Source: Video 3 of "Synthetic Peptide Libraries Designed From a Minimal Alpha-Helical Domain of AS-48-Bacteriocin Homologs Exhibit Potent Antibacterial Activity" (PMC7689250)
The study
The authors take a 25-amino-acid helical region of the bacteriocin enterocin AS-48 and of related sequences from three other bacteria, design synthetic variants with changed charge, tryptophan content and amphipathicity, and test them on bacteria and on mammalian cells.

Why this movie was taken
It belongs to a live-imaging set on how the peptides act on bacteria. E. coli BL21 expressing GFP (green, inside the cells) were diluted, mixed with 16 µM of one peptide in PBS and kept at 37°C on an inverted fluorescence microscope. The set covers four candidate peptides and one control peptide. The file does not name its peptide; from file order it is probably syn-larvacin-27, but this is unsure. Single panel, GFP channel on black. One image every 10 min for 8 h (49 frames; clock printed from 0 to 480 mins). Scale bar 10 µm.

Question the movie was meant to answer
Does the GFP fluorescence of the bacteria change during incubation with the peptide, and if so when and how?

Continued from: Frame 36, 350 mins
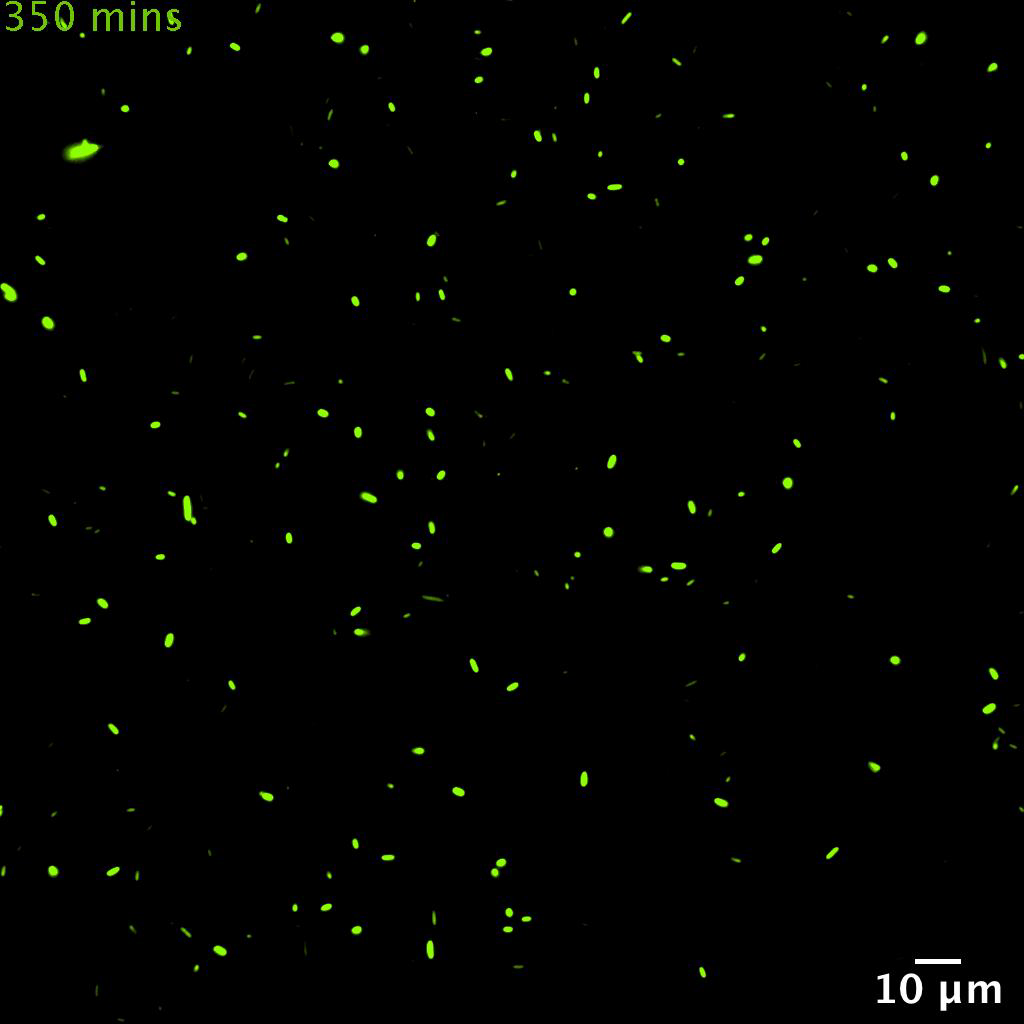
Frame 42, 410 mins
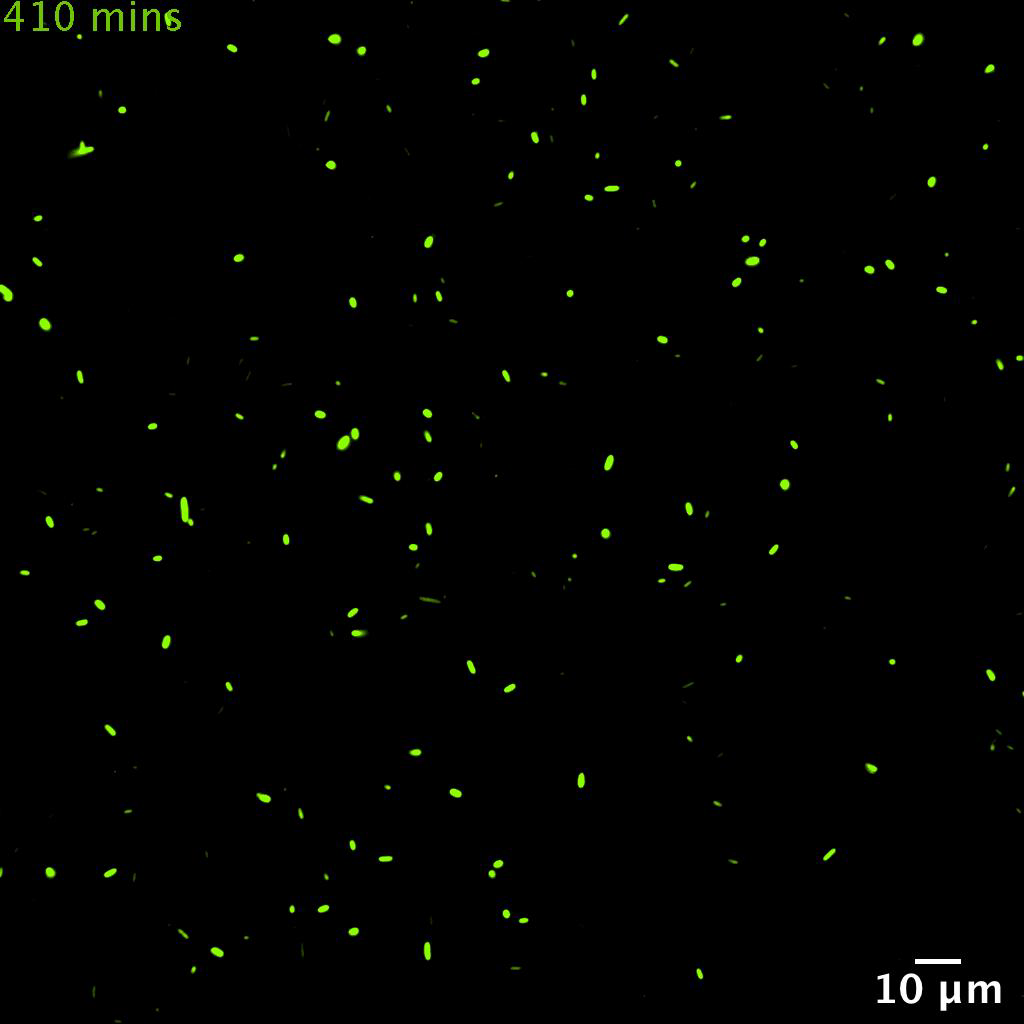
The *E. coli* cells keep losing GFP one by one, and the late in-place losses vary in how far they go. One rod stays bright until 390 mins, is thin and dim at 400 and is undetectable by 410, probably because its inner membrane breached and drained it within about 20 minutes. A thicker rod nearby narrows between 380 and 390 mins but then holds a clear signal, so it may have lost only part of its GFP or shifted its tilt. Several other rods also dim where they lie. Neighbours remain bright, which again argues against uniform bleaching.

Other losses are abrupt: the large clump sheds most of its bulk between 380 and 390 mins, leaving a thin, branched remnant. Detachment or lysis would fit. A large bright cell settles by 370 mins and persists, so intact cells are still arriving.

Most remaining bright cells still retain GFP. After nearly seven hours in PBS, starvation could contribute to these failures, so only the control can assign them to the peptide.

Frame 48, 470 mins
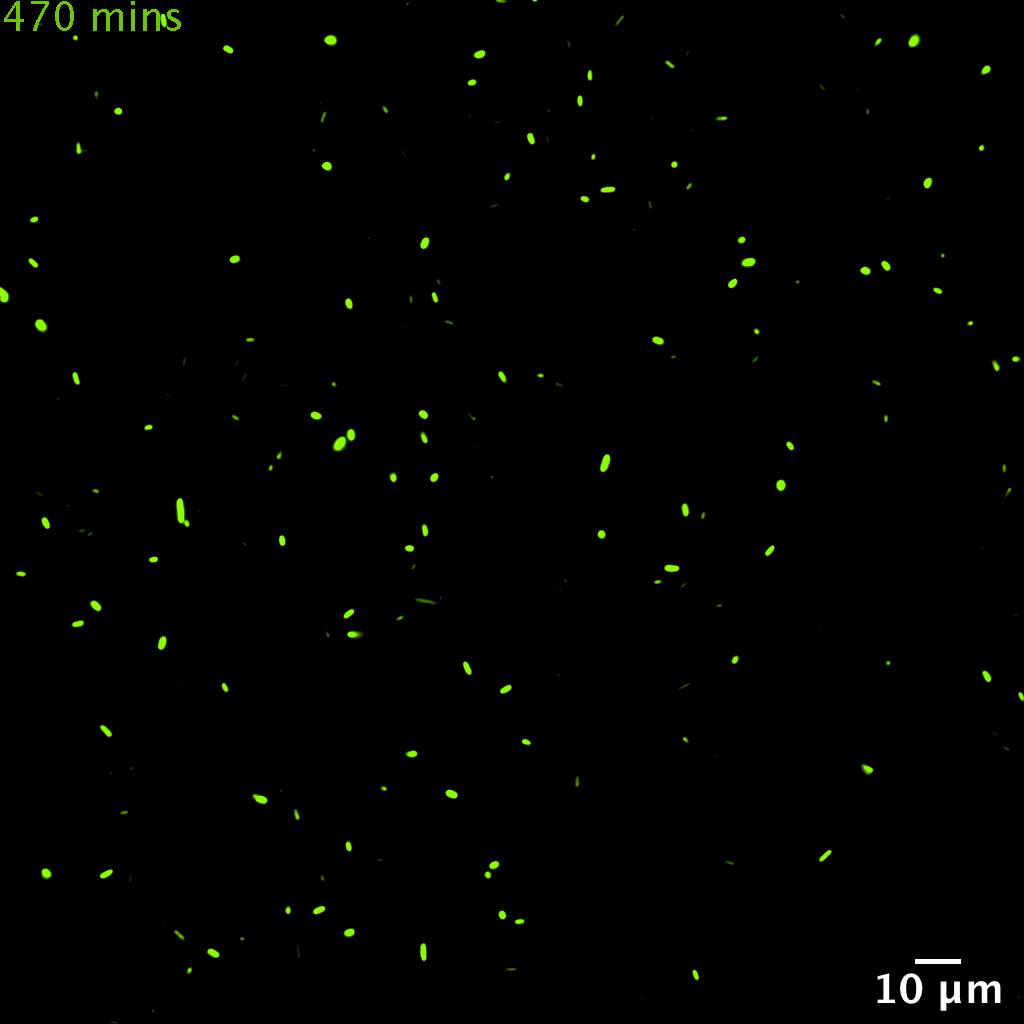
The *E. coli* cells are still failing one at a time at nearly eight hours, and several recent failures leave a dim rod or pass through a dim stage, which favours GFP escape over simple detachment. One rod stays bright until 450 mins, is thin and faint at 460 and dimmer still at 470 in the same place and orientation. Its inner membrane probably breached within one 10-minute gap, with residual protein draining more slowly. Another rod weakens slightly by 440 mins and is gone by 450, and a third leaves only a trace by 470.

A long, dim rod nearby hardly changes, so bleaching still does not explain these losses. The clump remnant drops abrupt bulk between 430 and 440 mins, leaving one small rod, and a bright cell settles by 440, so cells still detach and arrive too.

Most remaining bright rods keep their GFP. If the peptide is responsible, it causes slow, uneven failure rather than rapid mass rupture.

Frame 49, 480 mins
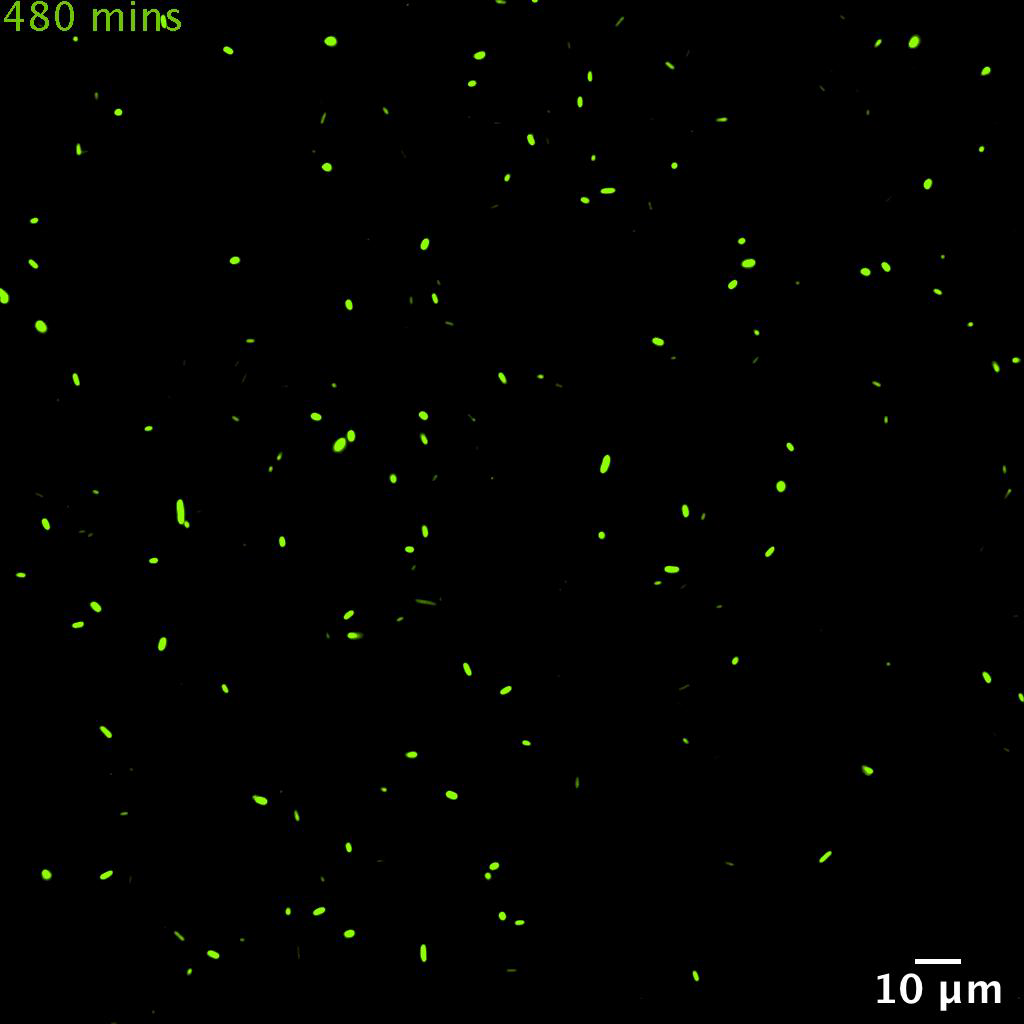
One more *E. coli* cell empties in the last 10 minutes, and it shows the two-step pattern clearly. A plump, bright rod at 470 mins is a thin, faint rod at 480 in the same place and at the same tilt, while the bright cell beside it is unchanged. Its inner membrane probably breached within this interval and released most of its GFP, with the wall keeping the remnant rod-shaped; a sudden drop in cytoplasmic pH could look similar. An already dim rod elsewhere disappears without a trace, through final leakage or detachment.

Almost every other cell is unchanged, including the faint remnants, so emptied cells can hold some residual protein for a while. At eight hours, roughly a hundred cells still fluoresce brightly, and the field gives about 15% of its starting signal. Scattered single-cell failures account for most of that fall, but not all: rods followed from start to end keep a median of only about 60% of their recorded signal. This slower fading of survivors could be leakage, acidification, protein loss or bleaching. Whether the peptide or starvation drives the failures, and whether the bright survivors are alive, cannot be told from this movie alone.

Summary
*E. coli* cells hold soluble GFP behind their inner membrane, so the protein escapes only through a large breach or lysis. Hundreds of bright rods show no wholesale loss at 10 mins, yet about 8–9% are already lost or sharply dimmed in each of the first two 10-minute gaps. Loss falls to 1–2% per gap between 60 and 120 mins, rises to 5–11% from 120 to 200 mins with a peak at 180–190, and settles near 2% after 240. It is scattered and cell by cell, never one collective step. From the first 10 minutes, some bright rods become thin and dim in place, probably because a breached inner membrane releases GFP while the wall keeps its shape. Many others vanish without trace in the first four hours, by lysis or detachment; later, in-place dimming predominates. By 480 mins roughly a hundred bright cells remain, a little under a quarter of the start, and some had settled during the movie. No clear growth or division appears, as expected in PBS. The peptide may weaken envelopes, but starvation could contribute, although *E. coli* kept 3 h in another nutrient-free buffer all resumed growth (PMC11774018).

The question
Yes, GFP fluorescence changes: the field's signal falls by about 85% over 8 h, mainly because bright cells are lost individually. Survivors also fade slowly, to a median of about 60% of their recorded signal in rods followed throughout. The frames at 0, 120, 200, 240 and 480 mins show the quiet hour, the wave and the slow tail. In-place losses at 10–20, 30–40, 110–120, 180–190, 310–340, 450–460 and 470–480 mins show single cells dimming, probably by leakage. Saturation hides small early losses, and many disappearances could be detachment. The movie therefore answers when and how GFP changes only partly. It cannot show that the peptide caused the change, that GFP leaked rather than lost fluorescence to acidification, or that bright cells are alive. Three companion movies differ widely: one loses about four fifths of its bright cells within 40 mins, one about half of its fluorescent cells in an hour, and one keeps over nine tenths at 120 mins but about two fifths at 480. Their frames do not say which peptide, or the control, each shows, so an identified control is still needed.

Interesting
1. Neighbouring cells fail hours apart. Close neighbours differ in their time of loss by nearly three hours on average, no less than cells paired at random. Asynchrony is clear; its cause is not. With another peptide, LL-37, *E. coli* cells also begin losing periplasmic GFP at widely different times (PMC5509375), and cells absorb that peptide unequally, depleting it for others (PMC6298785). Labelled peptide, a membrane-potential dye and fresh peptide added late would test whether this happens here.

2. Some bright rods drop within 10 minutes, then keep a faint rod-shaped signal, and this happens from the first 10 minutes to the last. I am fairly sure of the pattern, less of a sudden breach followed by slow drainage. Imaging every few seconds with propidium iodide and a pH-insensitive fluorescent protein would separate leakage from acidification.

3. One long, dim rod never collapses, but loses about half its signal smoothly from 120 to 480 mins, while nearby rods drop abruptly. It could be a low-expressing intact cell that bleaches or acidifies, or an emptied one slowly losing trapped GFP. I cannot tell which. Photobleaching recovery would test GFP mobility, a field imaged less often would test bleaching, and regrowth after washing into rich medium would test viability.

